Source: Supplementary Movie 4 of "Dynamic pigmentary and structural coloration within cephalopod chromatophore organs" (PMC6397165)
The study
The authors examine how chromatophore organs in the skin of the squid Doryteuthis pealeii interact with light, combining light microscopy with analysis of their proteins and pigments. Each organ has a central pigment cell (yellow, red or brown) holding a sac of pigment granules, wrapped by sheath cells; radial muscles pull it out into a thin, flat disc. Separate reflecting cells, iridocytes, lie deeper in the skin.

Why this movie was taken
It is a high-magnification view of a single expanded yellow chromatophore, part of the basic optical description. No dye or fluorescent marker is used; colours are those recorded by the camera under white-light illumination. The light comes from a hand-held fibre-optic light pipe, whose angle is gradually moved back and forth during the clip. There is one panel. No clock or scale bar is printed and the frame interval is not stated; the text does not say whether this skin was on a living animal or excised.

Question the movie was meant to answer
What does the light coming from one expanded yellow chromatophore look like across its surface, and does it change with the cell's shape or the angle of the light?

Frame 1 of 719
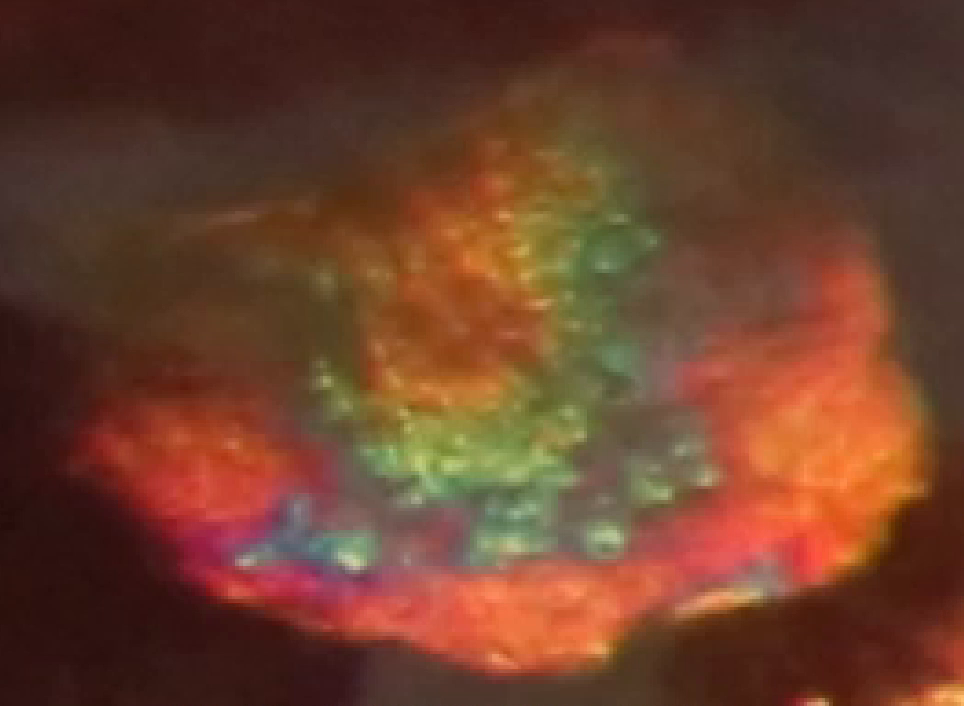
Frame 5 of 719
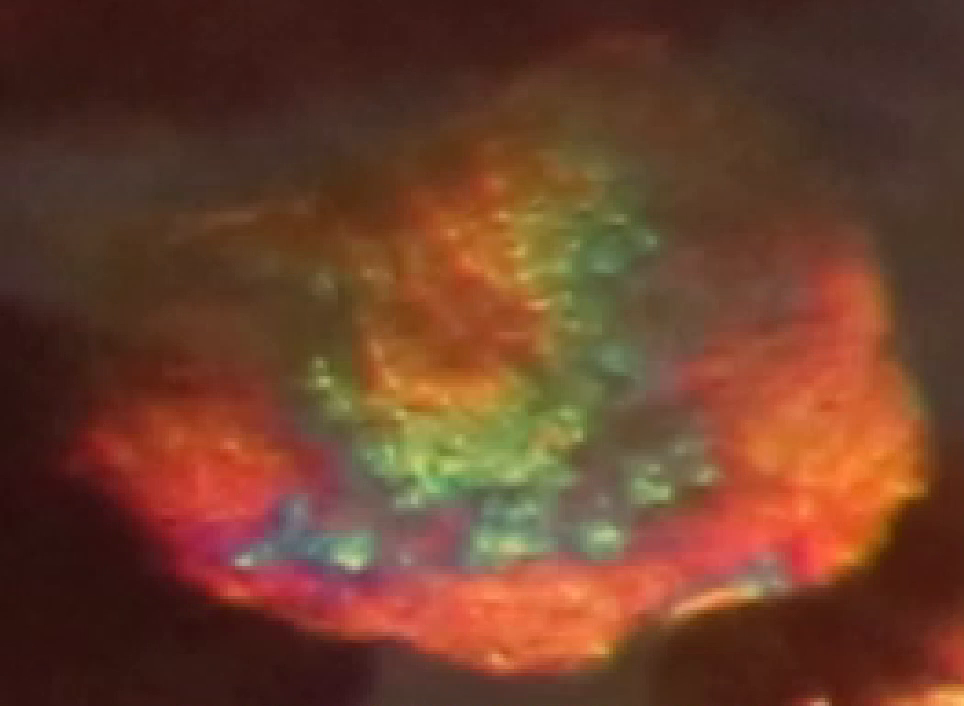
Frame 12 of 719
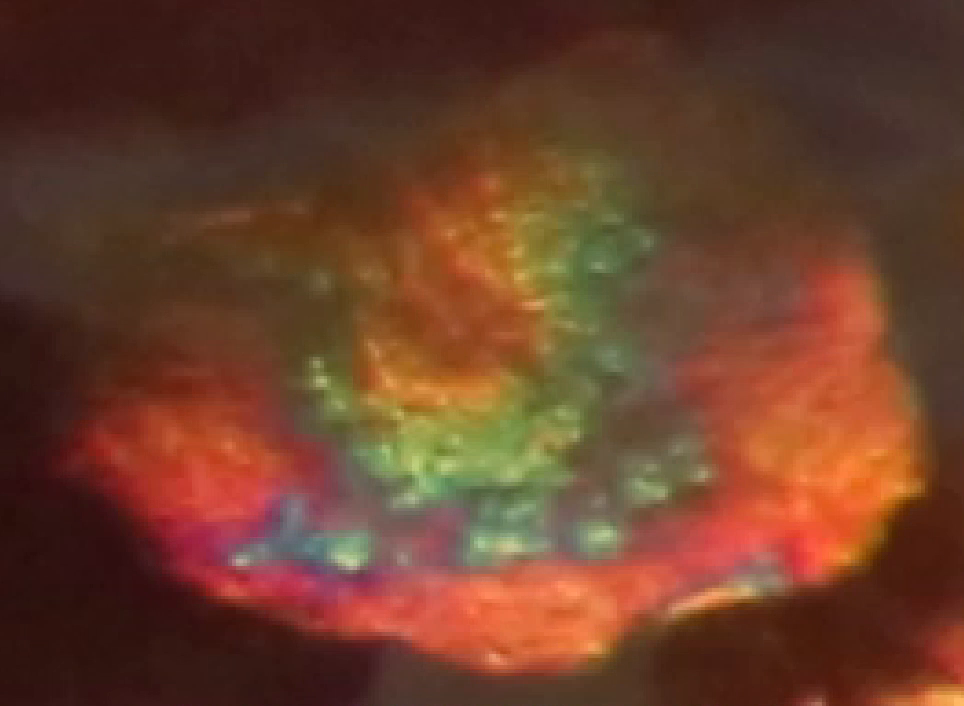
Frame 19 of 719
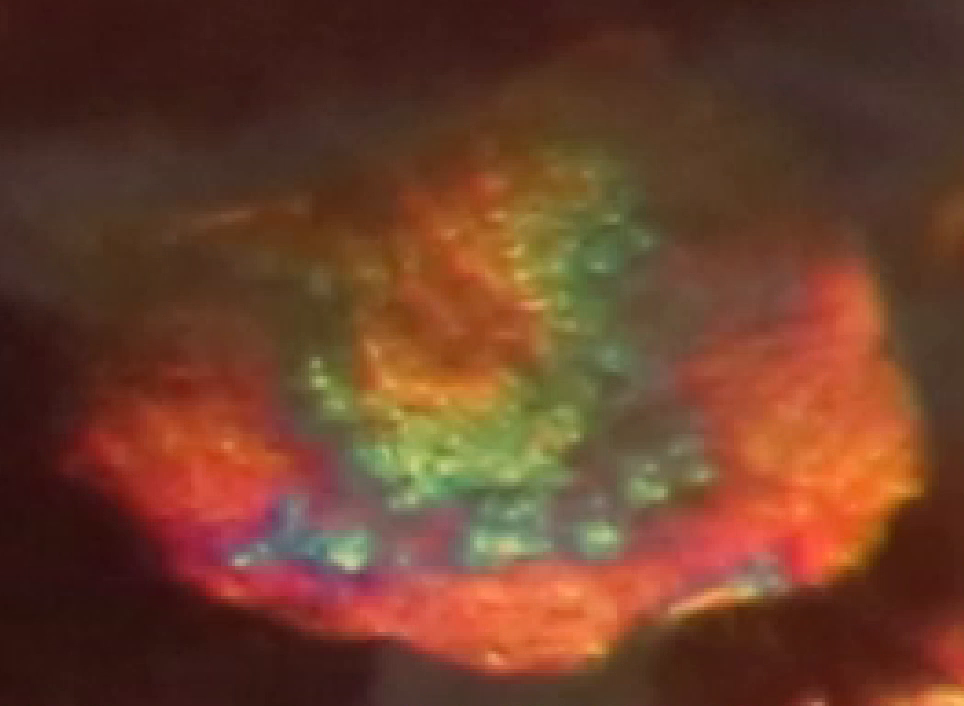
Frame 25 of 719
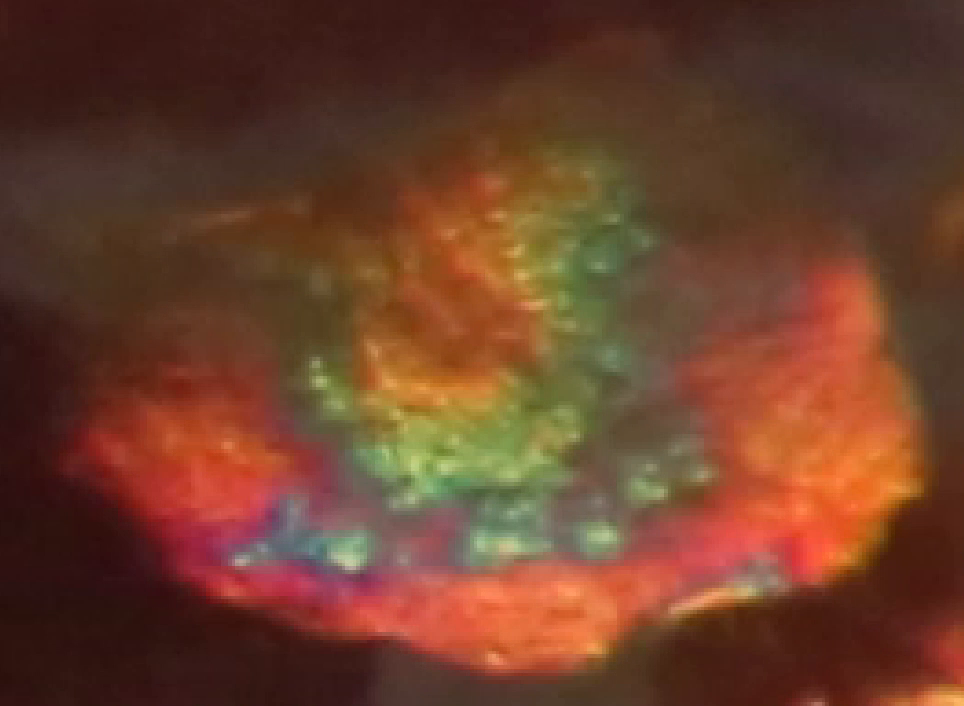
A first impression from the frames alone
On stretching, each zone takes on a hue from farther out in the radial colour sequence, as if the pattern moved inward. Seen: the order outward is orange/yellow, green, blue-green, violet, then red-orange. Between the smaller state (53-126) and the larger one (147-173, 230-251) the crescent goes orange to yellow, the glints yellow-green to blue-green, the branched cluster slate-blue to violet, and the grey gap beside it pinker. Each change is a step toward the next outer hue. Inference: one graded quantity, such as layer thickness or spacing that falls toward the rim, may set the whole pattern, with the red margin being a different interference order or a different reflector. This links the spatial pattern to the stretch response, which a mosaic of unrelated reflectors would not predict.

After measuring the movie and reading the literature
Squid pigment cell's colour zones shift together
In one yellow squid skin spot, 9 of 13 measured zones changed together toward the colour normally seen farther from the centre as its outline widened by about 3%, though moving light was not ruled out as part of the cause.

First, what was not or could not be shown. The light angle moved and is uncalibrated, there are no spectra, and no layer thickness was measured. The one available test of local stretch came out against the idea: the tracked inner outline did not grow (1.021 to 1.013) and did not correlate with inner hues, and local divergence was inconsistent. Cause is therefore inferred.

What is seen is a coordinated colour change in one cell. Its colours run from orange at the centre through yellow, green, blue-green and violet to red-orange at the rim. After registering the images and expressing colour as an angle round that loop, 9 of 13 zones advanced in the outward direction between early and late frames, eight by 16-26 degrees and one by about 50. Right-hand glints moved only 5 degrees, and the three margin zones were nearly static, one slightly backwards. So the reader's 'each zone' is too broad. Over the same interval the outer outline grew about 3%. The radial profile fits a small inward shift, clear in some sectors and negligible in another.

The clip carries less evidence than it seems. It plays forward, backward and forward again, leaving 35 distinct images and one net change. Outer area explains 79% of the mean colour shift, elapsed time 74% and brightness 50%; image-to-image agreement with area is weak (rho 0.32, p=0.06). Constant dark background colour argues against a camera shift.

In Movie 2, one cell's centre ran nearly a whole colour cycle in the opposite direction during one relaxation, and forward during the expansion before it. Later frames of that cell agree less well, its height tracking jumps, and an earlier faulty segmentation gave opposite correlations. Movies 3 and 5 gave no measured test.

The best explanation remains interference in layers thicker at the centre that thin as the organ widens, at about 60%; a change in light or surface angle is the main rival at about 25%. A static margin speaks against a single film reaching the rim.

The idea is already in the source. The Movie 4 caption gives deformation-linked hue change and greater central separation, the text predicts a blue shift on expansion, and Fig. 3 plots the relaxing Movie 2 cell. I looked at Figs 1, 2, 3 and 8 and the supplement text. Chameleon skin is the nearest opened relative outside squid, by a crystal lattice. What is left is the shared direction of 9 of 13 zones in one cell, and the margin exception: a modest check of the authors' proposal, to be settled by radial spectra under fixed light.

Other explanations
1. Light or surface-tilt angle: a higher incidence angle would also blue-shift all zones together. Brightness proxies explain 50% of mean phase, area 79%, but angle is uncalibrated. The caption says hues do not follow the light systematically; the main text suggests that yellow chromatophore hue varies with angle. It would also explain a shift without inner growth. About 25%.
2. Camera exposure or white balance: dark background constant, margin near static, RGB ratios moving in opposite directions in different zones. About 2%.
3. Mosaic of unrelated reflectors: the coherence of nine zones argues against it; may hold for the margin and right-hand glints. About 6%.
4. Tissue sliding under a fixed colour pattern or imperfect registration: registered and raw profiles both shift, but registration uses the reflective texture itself. About 5%.
5. Pigment thinning alone: does not by itself give green and violet; may colour the orange margin. About 2%.

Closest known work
Nearest: PMC6397165 (source, opened). Same cell, same graded-spacing idea, same stretch-thinning prediction, and a colour run plotted in Fig. 3. Left as new: 9 of 13 zones in one cell share direction, with the margin as exception.
PMC4366488 (chameleon, passages opened): colour set by nanocrystal spacing, with blue shift on hypertonic shrinkage; different animal, crystal lattice, no muscle stretch.
PMC8285536 (reflectin films) and PMC11354490 (reflectin assembly): abstracts only; film colour in vitro, and lamella tuning by charge and dehydration.
Searches returned no separate report; they cover open titles and abstracts only.

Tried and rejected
Later cycles as repeats: reversed copies. HSV hue: fails in greyish zones; replaced by loop angle. Thresholded saturated area: sensitive to lighting, not used as size. Inner outline and local divergence: did not support local stretch. Movie 2 segmentation: outlines failed, correlations 0.39 (216-238), 0.25 (228-236) and -0.73 (264-345) with area. Movie 2 kymograph: usable for frames 216-236, lower edge jumps.

